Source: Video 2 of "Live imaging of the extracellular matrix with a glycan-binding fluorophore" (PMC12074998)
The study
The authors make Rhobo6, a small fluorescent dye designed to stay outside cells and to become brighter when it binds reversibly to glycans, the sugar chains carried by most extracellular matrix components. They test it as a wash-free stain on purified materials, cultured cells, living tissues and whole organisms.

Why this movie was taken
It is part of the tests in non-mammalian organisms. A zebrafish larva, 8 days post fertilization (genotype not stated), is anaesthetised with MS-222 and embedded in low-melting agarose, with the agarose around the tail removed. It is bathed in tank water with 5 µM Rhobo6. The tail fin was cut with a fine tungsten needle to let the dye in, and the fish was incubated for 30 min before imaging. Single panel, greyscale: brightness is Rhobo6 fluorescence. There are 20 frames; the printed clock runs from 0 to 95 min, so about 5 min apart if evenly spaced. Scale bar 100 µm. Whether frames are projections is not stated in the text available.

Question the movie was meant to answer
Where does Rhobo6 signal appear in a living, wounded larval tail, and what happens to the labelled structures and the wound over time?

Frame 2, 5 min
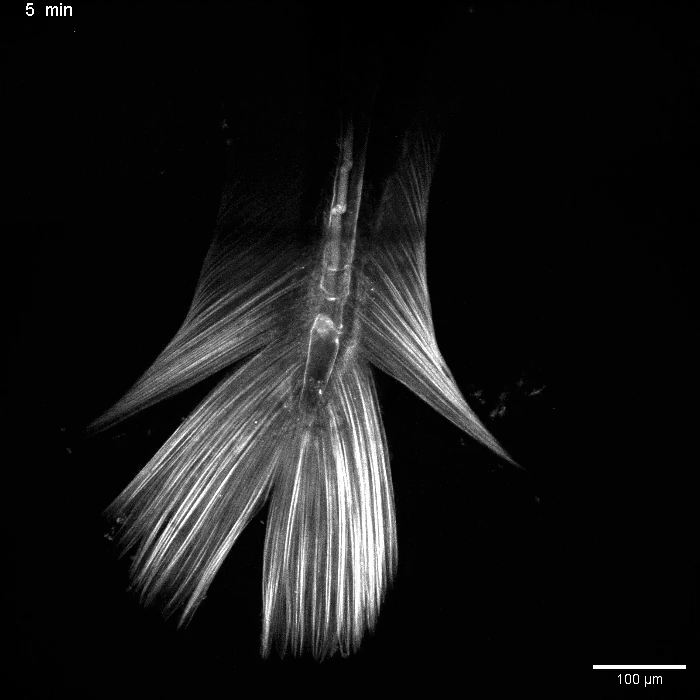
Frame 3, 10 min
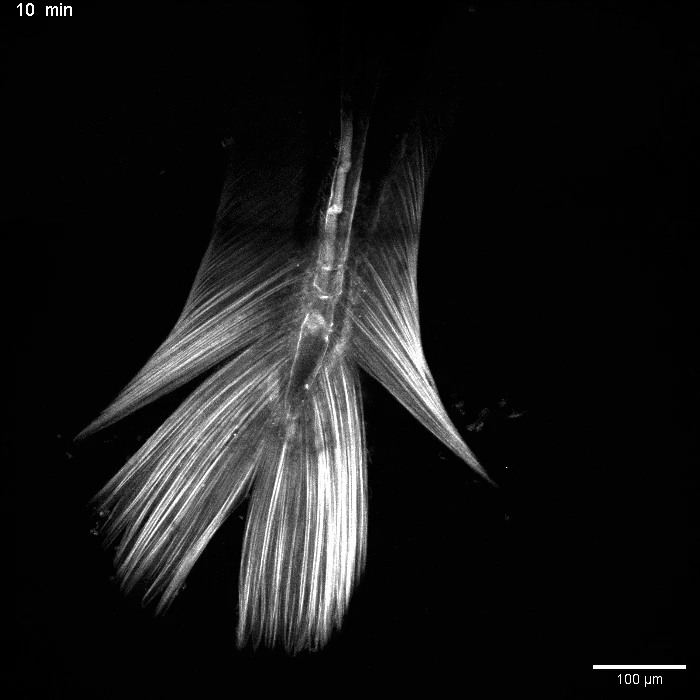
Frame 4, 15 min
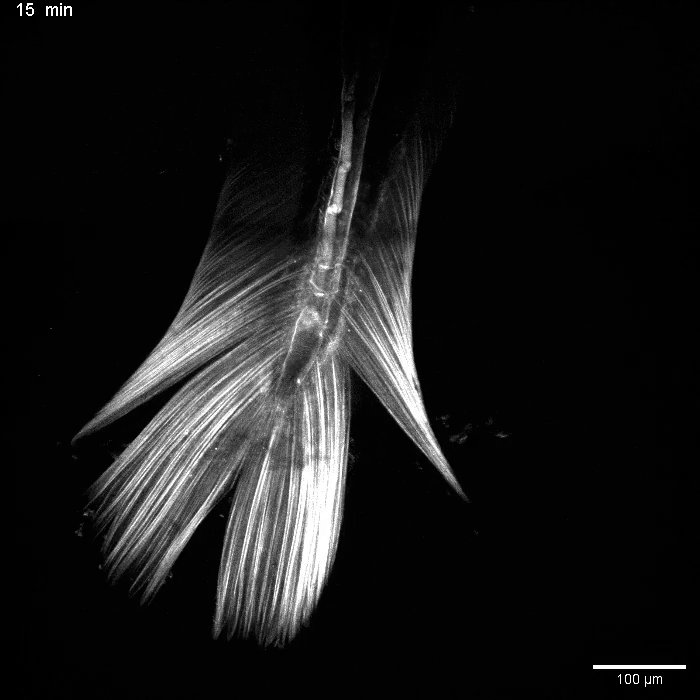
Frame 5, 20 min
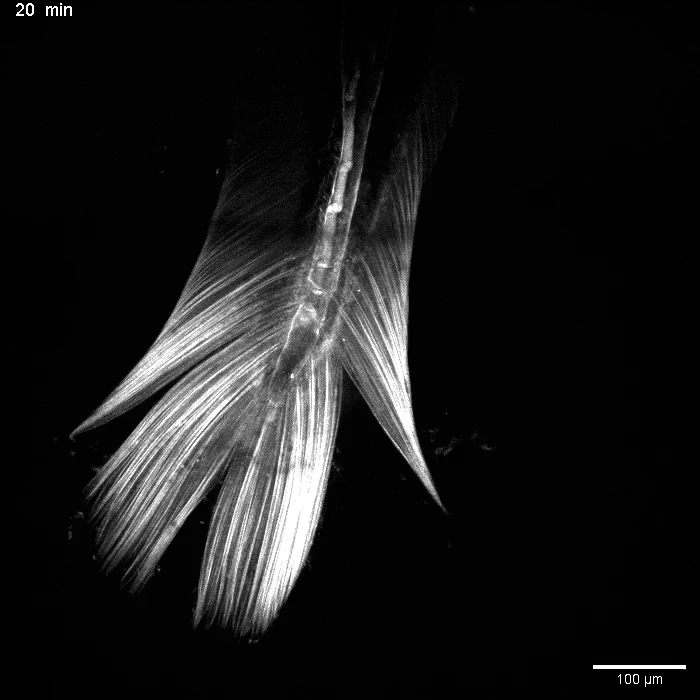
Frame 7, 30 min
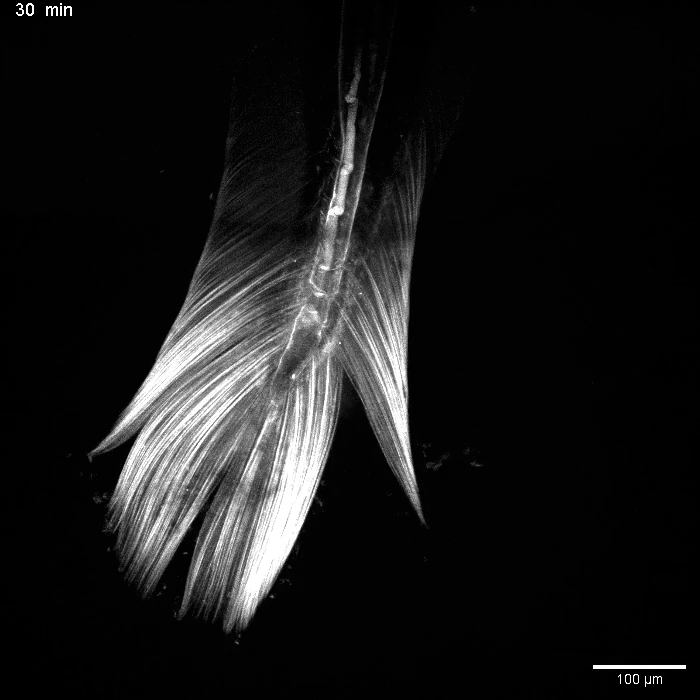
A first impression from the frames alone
A dim band travels along fixed actinotrichia toward the cut, then stops as the split stops shortening. Seen: a faint band level with the notochord tip at 5 min moves tailward at about 3 to 4 µm per minute through 30 min. It slows and halts about 105 µm beyond the tip near 40 min. The rods beneath keep their length and continuity, so the band is not carried by the matrix. The closed end of the split moves and stops on the same schedule. Inference: it could be the thick or rolled leading edge of an unlabelled epidermal sheet, revealed in negative because it shades the rods or limits dye access. Epidermal migration toward fin cuts is known. Its late timing (at least 30 min after the cut) and visibility as a negative image on a matrix dye would be new. A wrinkle or a focus shadow could also travel.

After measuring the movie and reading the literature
A likely skin edge glides over fin rods
In one cut zebrafish larval tail, a faint shadow slides outward over fin rods that keep their length, then slows and nearly stops after about 45 minutes, as the edge of an unlabelled sheet of skin might, although no skin marker was used to prove it.

What cannot be settled comes first. This is one larva in one movie, without a skin marker, depth information or a fixed control, so the identity of the moving object is inferred.

A zebrafish fin fold is stiffened by actinotrichia, collagen rods that lie just under the basal epidermis at this age. Here the rods are bright and the skin is unlabelled. The first reader saw a dim band moving over them, and it is there. Measured along the rods from a bright dot at the notochord tip, it runs from 38 µm at 5 min to 150 µm at 45 min. It starts at 5 µm/min and slows steadily, with a time constant near 20 min, so a constant 3 to 4 µm/min is too simple. An unguided search recovers the same front at 15 of 15 time points in two of four central and right rod groups. In the other two it drifts to slower trailing bands. The two left-lobe groups show decelerating paths of their own.

The matrix does not carry the band: the lobe end stays within 269 to 282 µm of the dot for 80 min. Nor is it the imaging seam, which is fixed in the image. The tail drifts up and then down while the band keeps going one way.

Evidence for a physical sheet is mixed. For it, a faint bright bar spans the open split and moves tailward on a similar schedule, which a shadow would not do. The lobe also narrows from 144 to about 97 µm. Less helpful is the debris. One tuft rides close to the band, but debris well ahead moves too, about 60 to 70% as far, so it does not single out an edge. Brightness also partly recovers behind the line, leaving its darkness unexplained.

I favour the margin of epidermis advancing over the rods, at about 60%, lowered after the debris test. The chief rival, about 28%, is a fold in fin or skin as the lobe narrows; the several parallel bands suit it.

The paper describes wound healing and labelled matrix only, and its Extended Data Fig. 6e shows four time points with no front marked. Skin migration towards larval fin wounds is well known. The nearest paper opened reports that it ends within 15 to 20 min in labelled 3 dpf larvae. What is left as new is later motion, from about 35 to 75 min after the cut, in one 8 dpf larva, seen in negative on a matrix dye. A basal-cell membrane reporter with z-stacks would decide.

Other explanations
1. Fold or wrinkle of the fin or of a contracting skin already covering it: about 28%. For: several transverse bands, lobe narrowing on the same schedule, and debris moving both at and ahead of the band. Against: the bar crossing the open split, and a path of more than 110 µm over rods that do not change length. A wrinkle at the rim of a moving sheet merges with the best reading.
2. Focal-plane crossing or shadow as the tail tilts: about 6%. For: the tail swings, z-handling is unknown, and swinging could also shift debris. Against: the tail drifts up until 25 min and then down while the band keeps going one way; the split bar is brighter than its background, not a shadow.
3. Mesenchymal cells or leukocytes between the rod layers: about 3%. Against: a continuous line across many rods and a bar across the split.
4. Dye-entry front: about 2%. It should leave brightness behind it, not a local dip.
5. Stitching seam, bleaching edge or display artefact: about 1%. The real seam is fixed; the band moves in image and tissue frames.

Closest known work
Nearest, opened: PMC7721437 (passages), Kennard and Theriot, lacerated larval tailfins. Same: skin moves towards the wound, then stops. Different: 3 dpf, fluorescent basal cells, migration over within about 15-20 min of injury. Left as new: in 1 larva of 8 dpf, a front still moving from about 35 to 75 min after the cut, seen as a negative image against dye-labelled rods. Age, wound size and temperature may explain the timing.
PMC11361710 (passages), Fister et al.: rapid collective keratinocyte migration in larval fins, mainly after burn, 3 dpf, labelled cells; no negative image on matrix in the passages read.
PMC5790375 (passages), LeBert et al.: epithelial extensions with collagen fibres in wounded fins by SHG time-lapse; projections from about 18 h, fibres reorganising, not rods of nearly constant length within 2 h.
PMC6602581 (passages), Miskolci et al.: collagen in several fin wounds over hours to days; no such front in the passages read.
PMC11409509 (passages), Kuroda et al.: dye-stained actinotrichia in two layers just below basal epidermis at 8 dpf; supports the anatomy, no wound front in the passages read.
PMC5927524 (abstract opening only): rapid re-epithelialisation of adult zebrafish skin wounds by crawling.

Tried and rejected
Debris as an exclusive marker of the edge: rejected, because debris ahead of the band moves too. An earlier detector had reported mostly the one tuft and made the link look cleaner than it is. First automatic tracker lost the front in one group and was discarded; guided minima replaced it, and an unguided path search was then run, matching the guided front in 2 of 4 central and right groups. Stationary seam: found at y about 242, so the seam test works, and it is not the band. Split apex at low thresholds was unstable, and the right-notch measure missed a web that is visible, so neither is used. Profile correlation cannot test rod sliding because rods are uniform along their length; lobe-end distance was used. Late dimming was not pursued because of overall fading.

